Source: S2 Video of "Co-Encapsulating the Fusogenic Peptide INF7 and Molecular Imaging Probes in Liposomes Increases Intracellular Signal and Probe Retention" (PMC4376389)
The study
The authors load cultured CV1 cells (African green monkey kidney epithelial line) with liposomes carrying fluorescent tracers, with or without INF7, a pH-sensitive membrane-disrupting peptide derived from influenza, and test how the peptide affects where the tracer goes and how long cells keep it.

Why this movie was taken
It is the control without INF7, paired with S1 Video (liposomes with INF7). Cells took up liposomes filled with 90 mM sulforhodamine B for 1 h (the Methods say 30 min), were washed, and were imaged live; 1% acetic acid was added to the bath during the recording, bringing it to about pH 3.5. Red is sulforhodamine B, self-quenched inside intact liposomes and brighter once diluted. Single panel, widefield epifluorescence, 40x oil objective. No clock, scale bar or acid-addition mark is visible in the first and last frames; frame interval and scale are not stated.

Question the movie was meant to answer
Does the distribution of sulforhodamine fluorescence in these cells change when the bath is acidified, and if so, how?

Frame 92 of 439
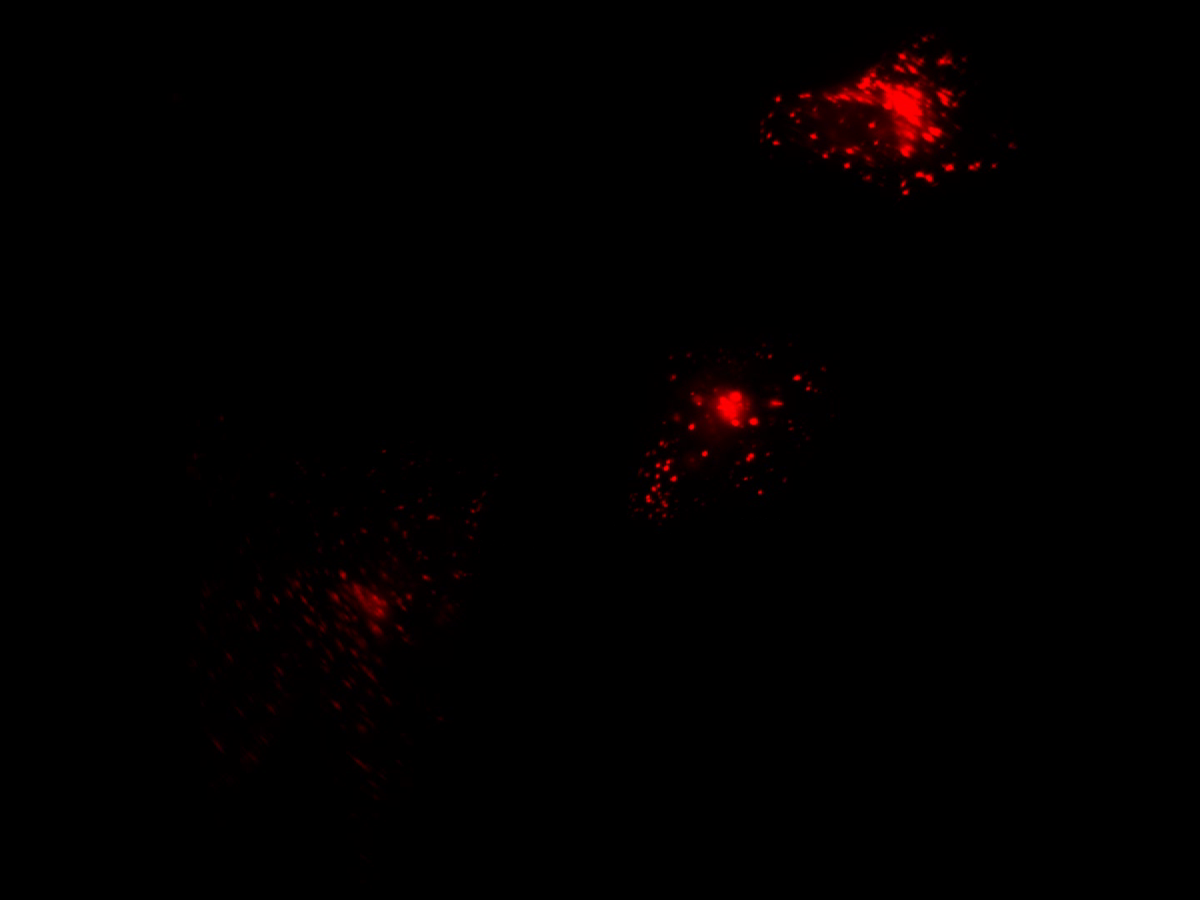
These CV1 cells have taken up liposomes by endocytosis and hold the sulforhodamine B in membrane-bound compartments. In cultured cells generally, such cargo passes from peripheral early endosomes to late endosomes and lysosomes, which dynein draws along microtubules toward the cell centre as their lumen acidifies. Sulforhodamine crosses membranes poorly, so it should stay inside unless a membrane fails. INF7 would disrupt membranes at low pH, but these liposomes lack it. The test is therefore whether acid alone can release the dye. Acetic acid adds a complication: its uncharged form enters cells, so the cytosol and organelles probably acidify along with the bath.

In this frame the dye is still largely compartmentalised. Three cells show separate puncta out to their margins and a dense juxtanuclear cluster, probably late endosomes and lysosomes near the microtubule-organising centre. No cell has a strong, even cytosolic or nuclear signal; the faint haze around the clusters could be out-of-focus light or a little free dye. The lower cell is much dimmer, from less uptake or stronger self-quenching, and its parallel streaks may be optical rather than tubular endosomes. Bright puncta suggest some dequenching inside compartments, although many packed liposomes could also contribute. Whether acid has already been added cannot be told from this frame.

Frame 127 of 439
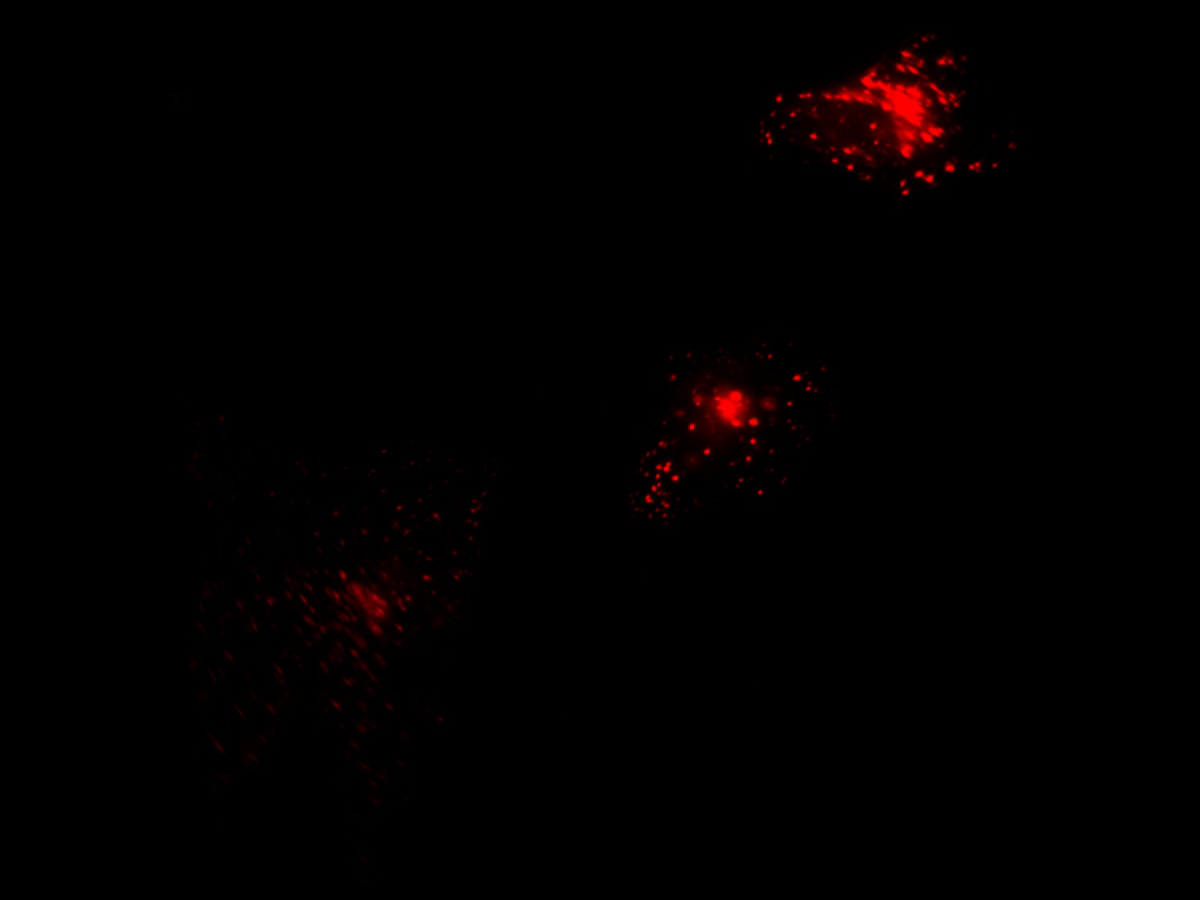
The cells keep sulforhodamine B inside their endosomes and lysosomes over this interval, while a few of these compartments move. In the middle cell, a close pair of puncta on the side of the juxtanuclear cluster away from the densest peripheral group has rearranged into two separate spots. This is more likely transport of individual vesicles along microtubules than fission, which these frames cannot resolve. Most other puncta and all three juxtanuclear clusters hold their places, so the whole cell is not drifting.

An elongated punctum beside the middle cell's cluster has become a dim, blurred spot. It probably left the focal plane, but leakage from that one compartment is possible. Neither the cytosol nor the nuclear region brightens clearly, so there is no sign of widespread release.

In other cultured cells, acetate-induced cytosolic acidification sends lysosomes outward. No such shift appears here, which fits acid not yet added or not yet acting, but cannot settle which.

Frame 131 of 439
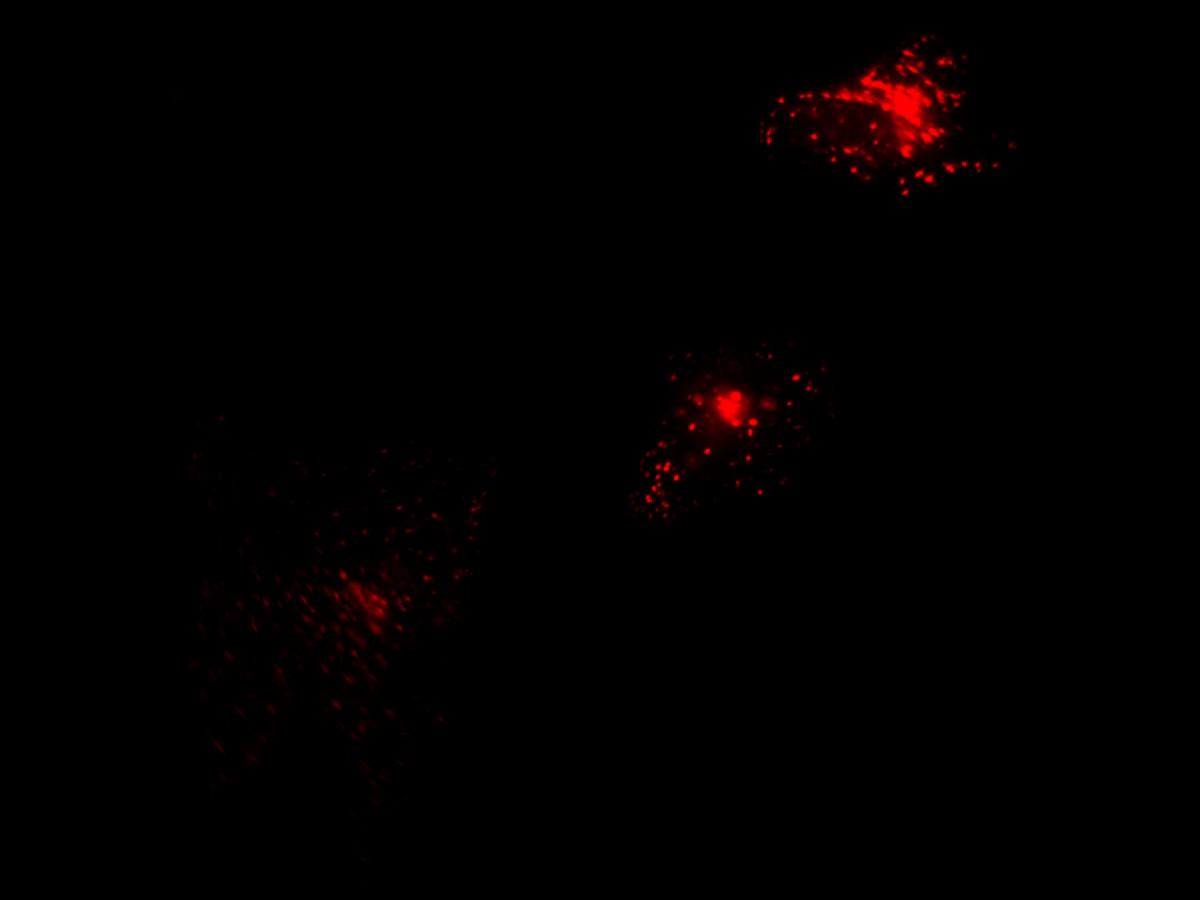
The CV1 cells are still moving individual dye-loaded endosomes or lysosomes while keeping the sulforhodamine B inside them. In the middle cell, one punctum beside the juxtanuclear cluster has moved a short way inward, closing on a stationary bright neighbour. In the upper cell, one member of a tight peripheral group has separated and shifted toward the cell body, while the rest of that row stays in place. Single vesicles moving against fixed neighbours suggest short microtubule runs, and the inward direction would fit dynein, although two examples cannot establish a bias.

The dim, blurred spot beside the middle cell's cluster persists with little change. This favours a compartment lying out of focus over one that is rapidly emptying, but the interval is short. The cytosol and nuclear regions do not brighten. Continued transport suggests the cells still have ATP and working tracks, so any acid present has not yet stopped trafficking.

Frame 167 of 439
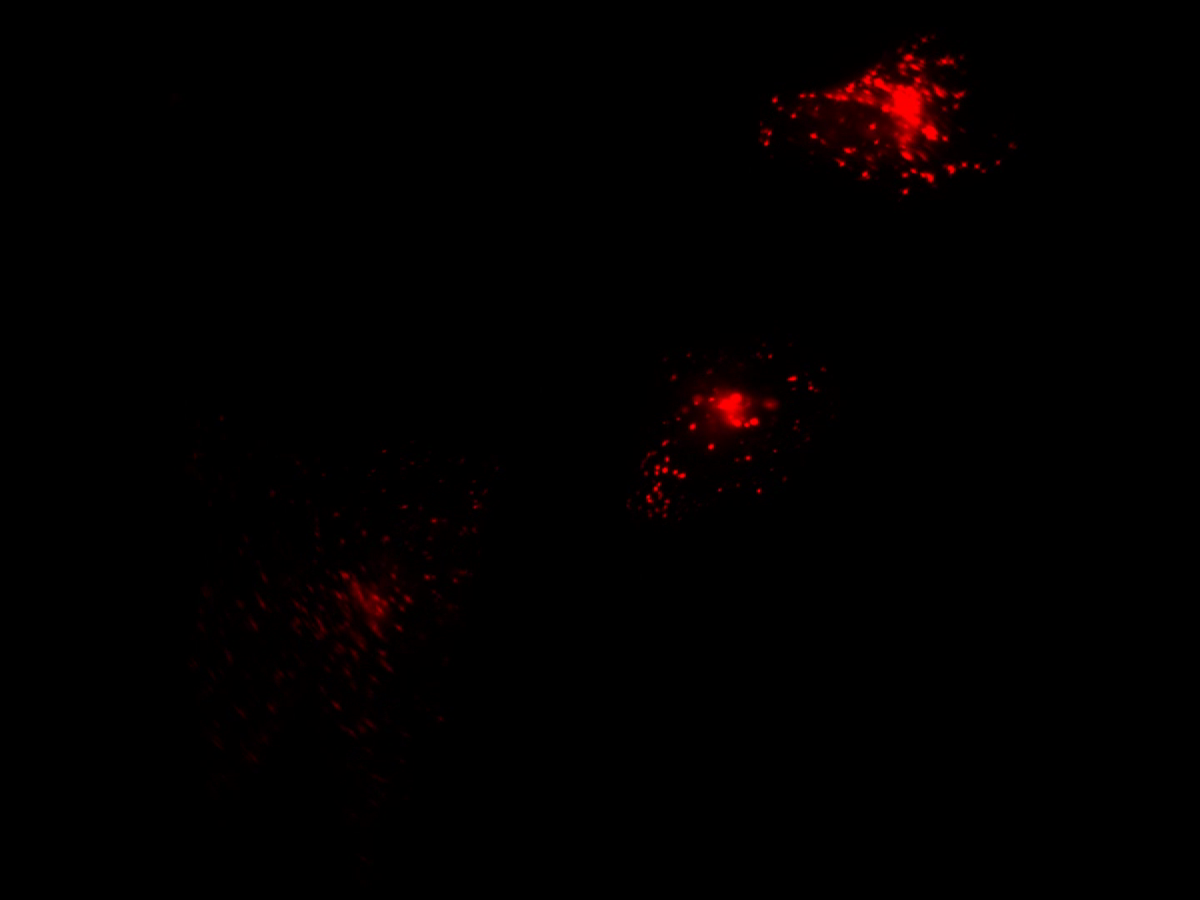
The CV1 cells keep redistributing individual endosomes or lysosomes and still hold the sulforhodamine B inside them. In the middle cell, the punctum that was closing on its neighbour beside the juxtanuclear cluster now sits against it; this could be docking, fusion or simple overlap, which widefield cannot separate. Puncta in that cell's peripheral group have also spread apart, some toward the cell body. In the upper cell, the row running to the cluster has broken into more distinct puncta, and vesicles flanking the cluster have rearranged. These shifts differ between neighbours, so they probably reflect motor-driven transport, with some focus change.

The blurred spot beside the middle cell's cluster is now slightly brighter and more compact, which further weakens the leakage reading. A fainter blur nearer the periphery has faded, perhaps by leaving focus.

The cytosol and nuclear regions stay dark, and the juxtanuclear clusters neither disperse nor flood the cells. There is still no visible acid response, but whether acid is present remains unknown.

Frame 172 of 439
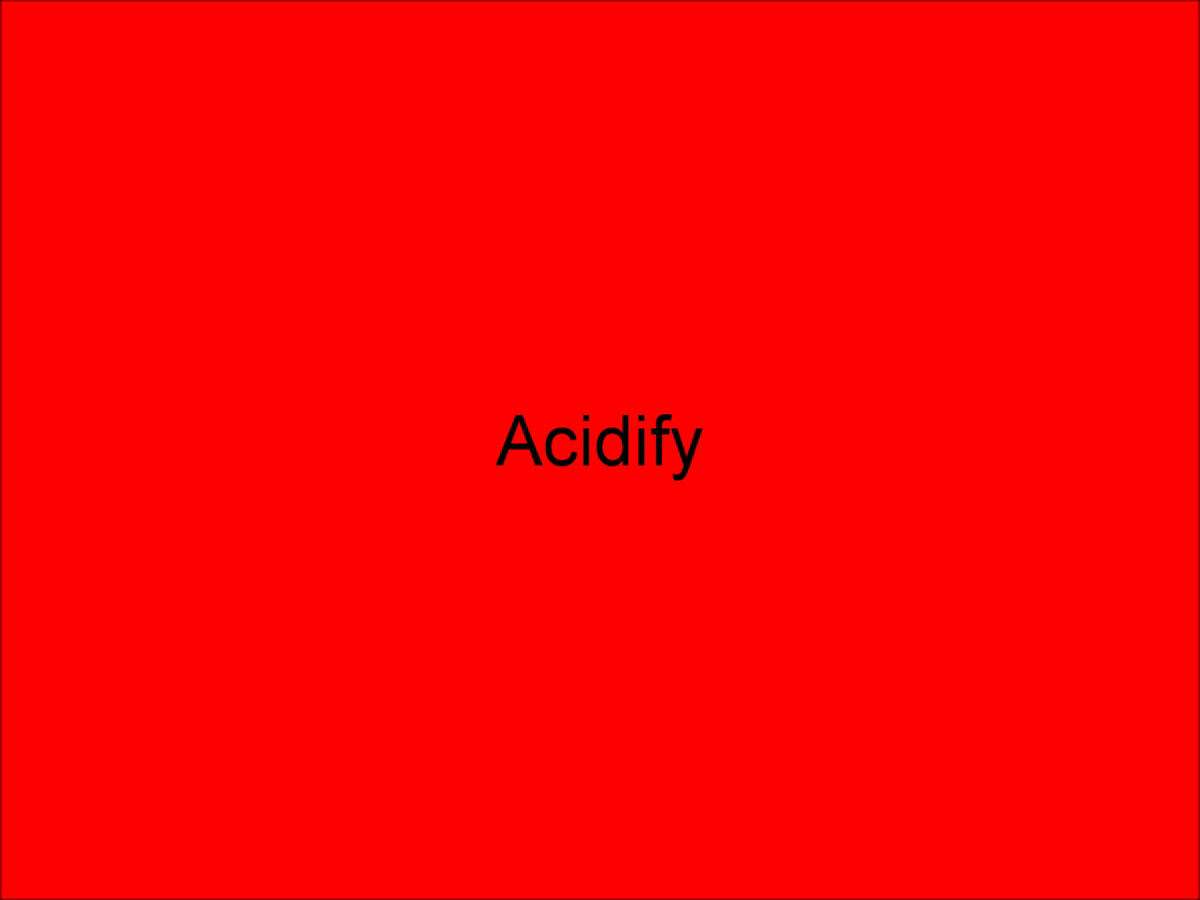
The CV1 cells are about to meet, or have just met, the acid: a full-field "Acidify" card replaces the image here, so its uniform fill is not released sulforhodamine B, and the frame shows nothing of the cells' response. The card most likely marks the acetic acid addition. That resolves the uncertainty in my earlier notes: the compartmentalised dye and moving endosomes or lysosomes up to frame 167 are probably the pre-acid baseline, and say nothing about acid resistance.

At about pH 3.5, below acetic acid's pKa of 4.76, roughly 95% of it is uncharged and can cross membranes quickly, so the cytosol should acidify too. Sulforhodamine's fluorescence is known to depend little on pH, so later brightening would point to dequenching. If it stayed punctate, liposomes would be leaking inside intact endosomes; spread through cytosol and nucleus would mean the endosomal membrane had failed as well. Halted or outward vesicle movement would suggest acid stress without release.

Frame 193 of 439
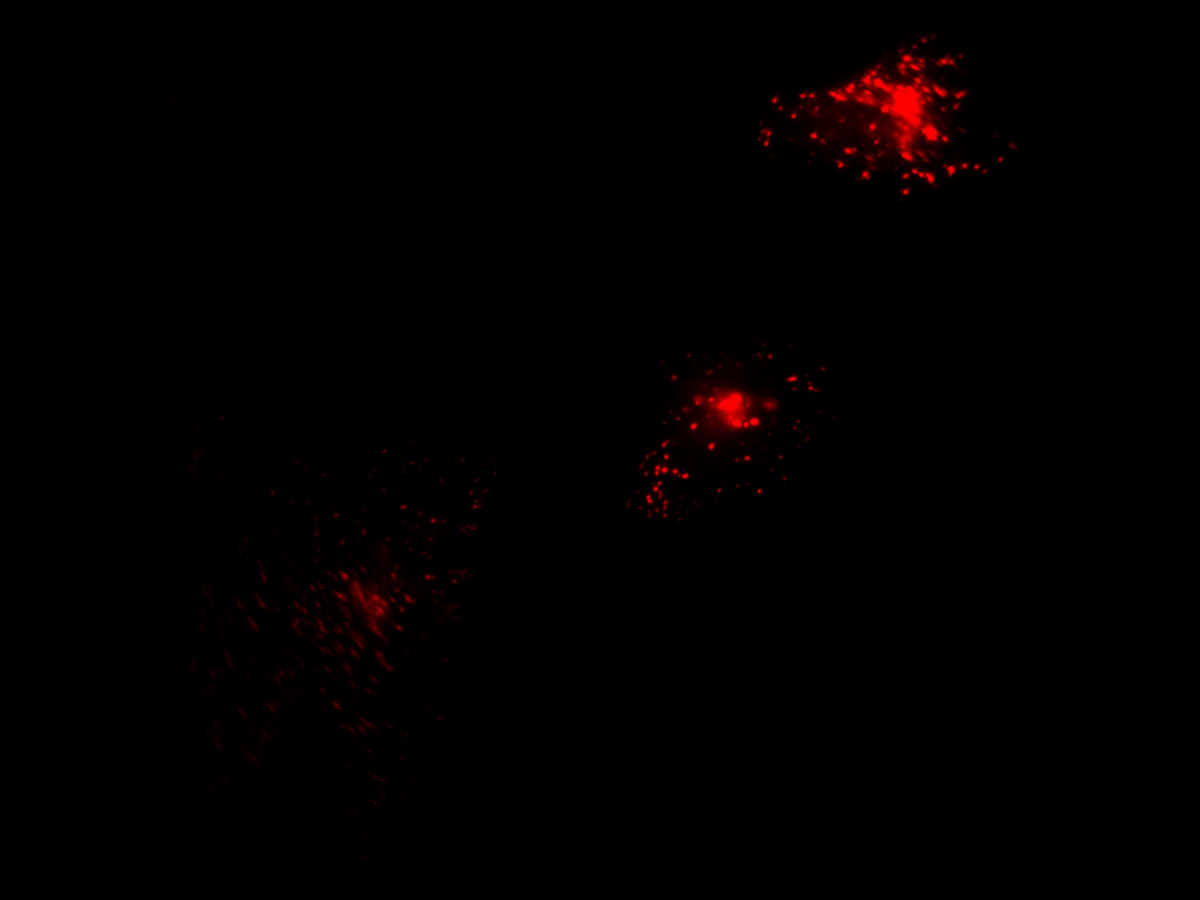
The CV1 cells were still transporting endosomes and lysosomes up to about this moment, and they still confine the sulforhodamine B to them in this first view after the "Acidify" card. In the middle cell, the pair that had left the peripheral group has spread further apart, and small vesicles elsewhere have shifted. The displacements across the card are about as large as those between two successive images before it, so probably little time has passed and the acid has hardly had time to act.

All three cells keep discrete puncta out to their margins and a compact juxtanuclear cluster, and none shows dye flooding the cytosol or nucleus. The faint halo around the middle cell's cluster matches the earlier haze, so it is more likely out-of-focus light than escaped dye. This frame is therefore close to a baseline and says little about resistance to acid.

Retention would be plausible without INF7: late endosomes and lysosomes normally withstand a lumen near pH 4.5–5, and sulforhodamine's sulfonates should stay charged at pH 3.5, limiting its passage through membranes. Liposomes could still leak inside intact endosomes, but the brightest clusters look saturated and could hide modest dequenching.

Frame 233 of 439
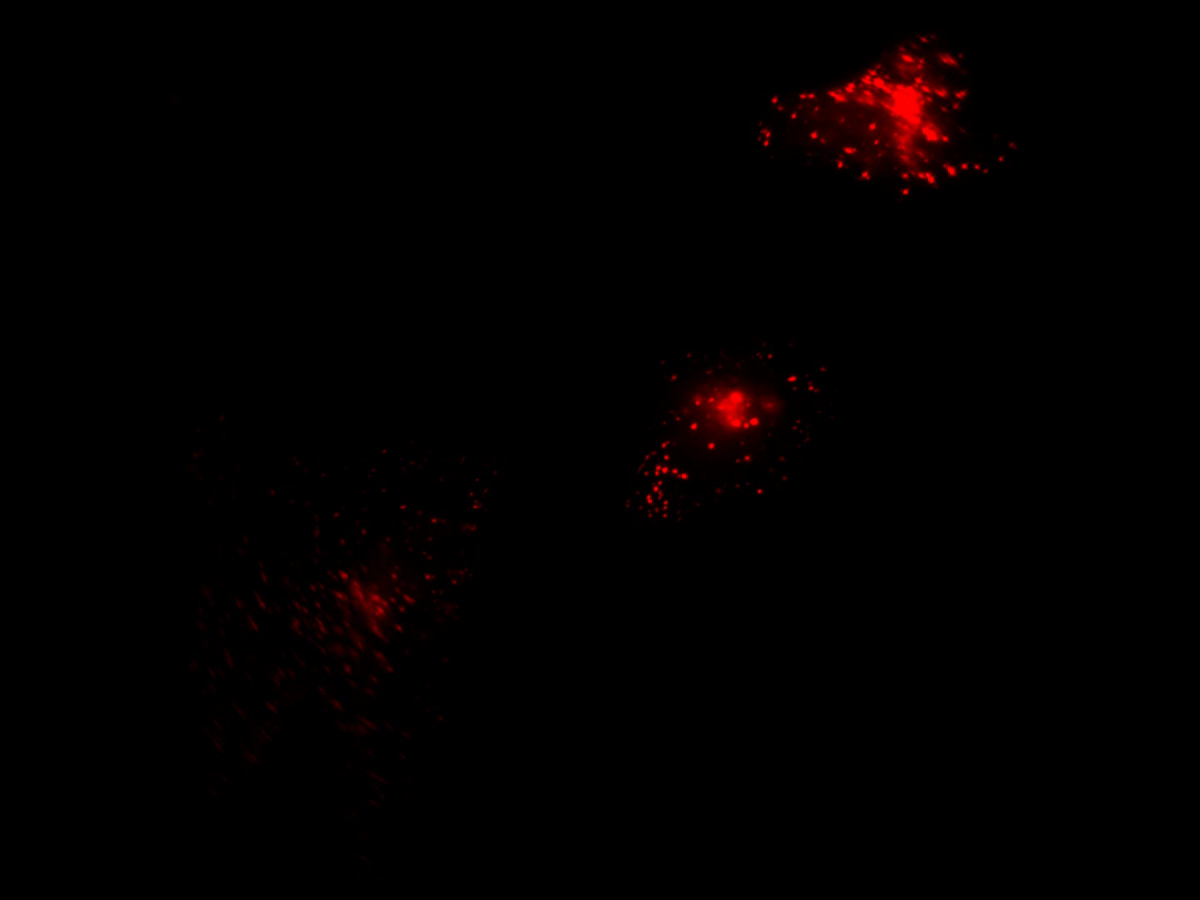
The CV1 cells have stopped moving their endosomes and lysosomes, which is the first likely sign that acid has reached the cytosol. The stop is abrupt: before the "Acidify" card about one punctum in ten was displaced at each new image, but from the first new images after it, by about frame 201, almost none is. Undissociated acetic acid probably lowered cytosolic pH enough to stall motors, ATP supply or microtubules, or to stiffen the cytoplasm, as acidification does in yeast (PMC4850707).

Diffuse signal around the puncta also rises, by roughly a third in the upper and middle cells and less in the lower one, mostly before frame 215 and then levelling off. Some central puncta soften while peripheral ones stay sharp. Early leakage, dequenching or a focus change as the thick cell centre alters shape could each contribute.

At frame 233 itself, one bright compartment at the edge of the upper cell's juxtanuclear cluster loses its dye between one image and the next, while its neighbours stay. Diffuse signal across that cell rises by about 5% in the same step, with less change in the middle cell and none in the lower one. This fits rupture of a single endosome or lysosome into the cytosol. Most compartments remain filled, so acid without INF7 has not caused wholesale release.

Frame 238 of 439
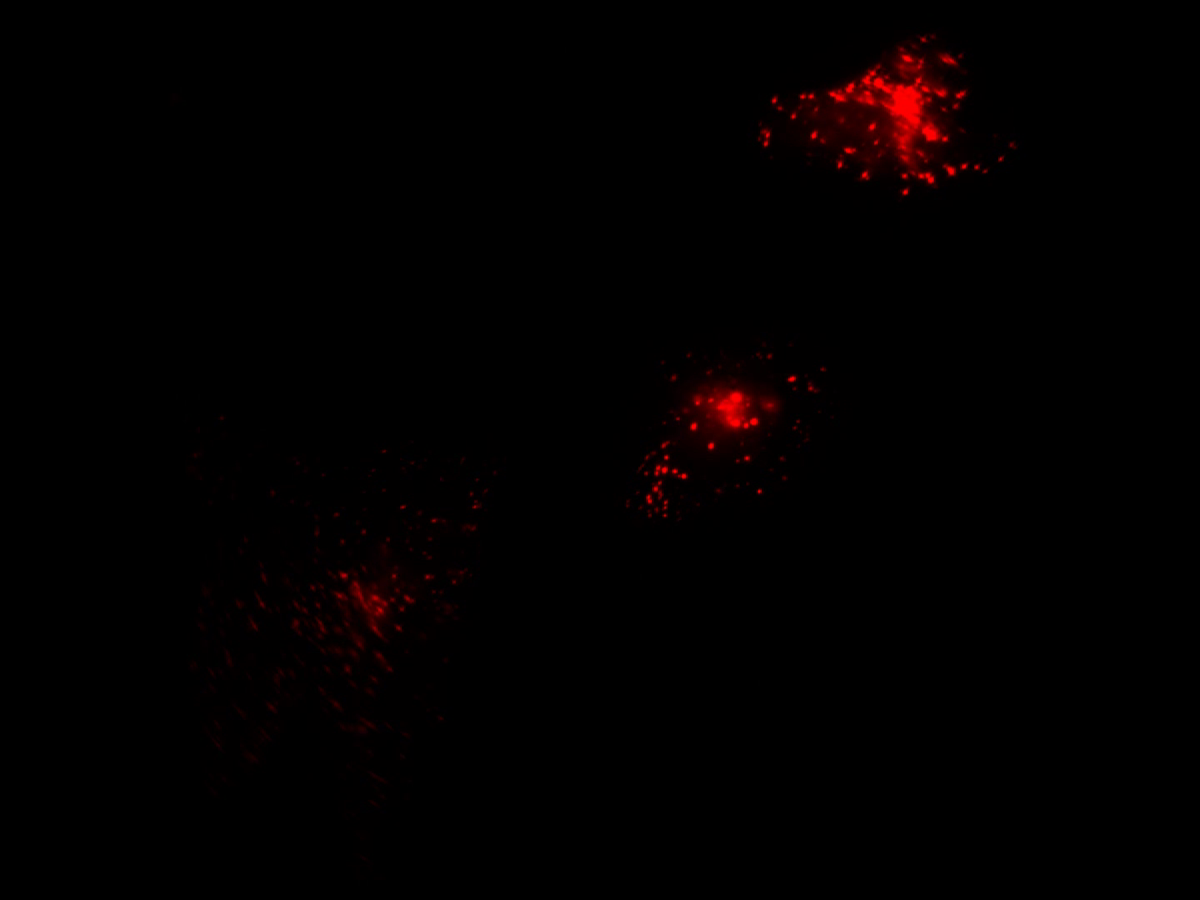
The CV1 cells keep their endosomes and lysosomes stationary and the sulforhodamine B inside them. In the middle cell, every punctum I can match holds its place, both in the peripheral group and beside the juxtanuclear cluster, and the upper cell's outlying row is equally fixed. Before the "Acidify" card, a similarly short interval (frames 127 to 131) was enough for single vesicles to shift against their neighbours. This strengthens the reading that transport has stalled, probably because acetic acid has lowered cytosolic pH, provided the frame timing is the same.

The haze around the central clusters persists without a clear further increase, and the peripheral puncta neither fade nor swell into diffuse patches. This short interval therefore adds no evidence of leakage and cannot separate slow release from defocus. Loss of movement without widespread dye release suggests that acid can impair the cell's transport machinery while most endosomal membranes still retain the dye.

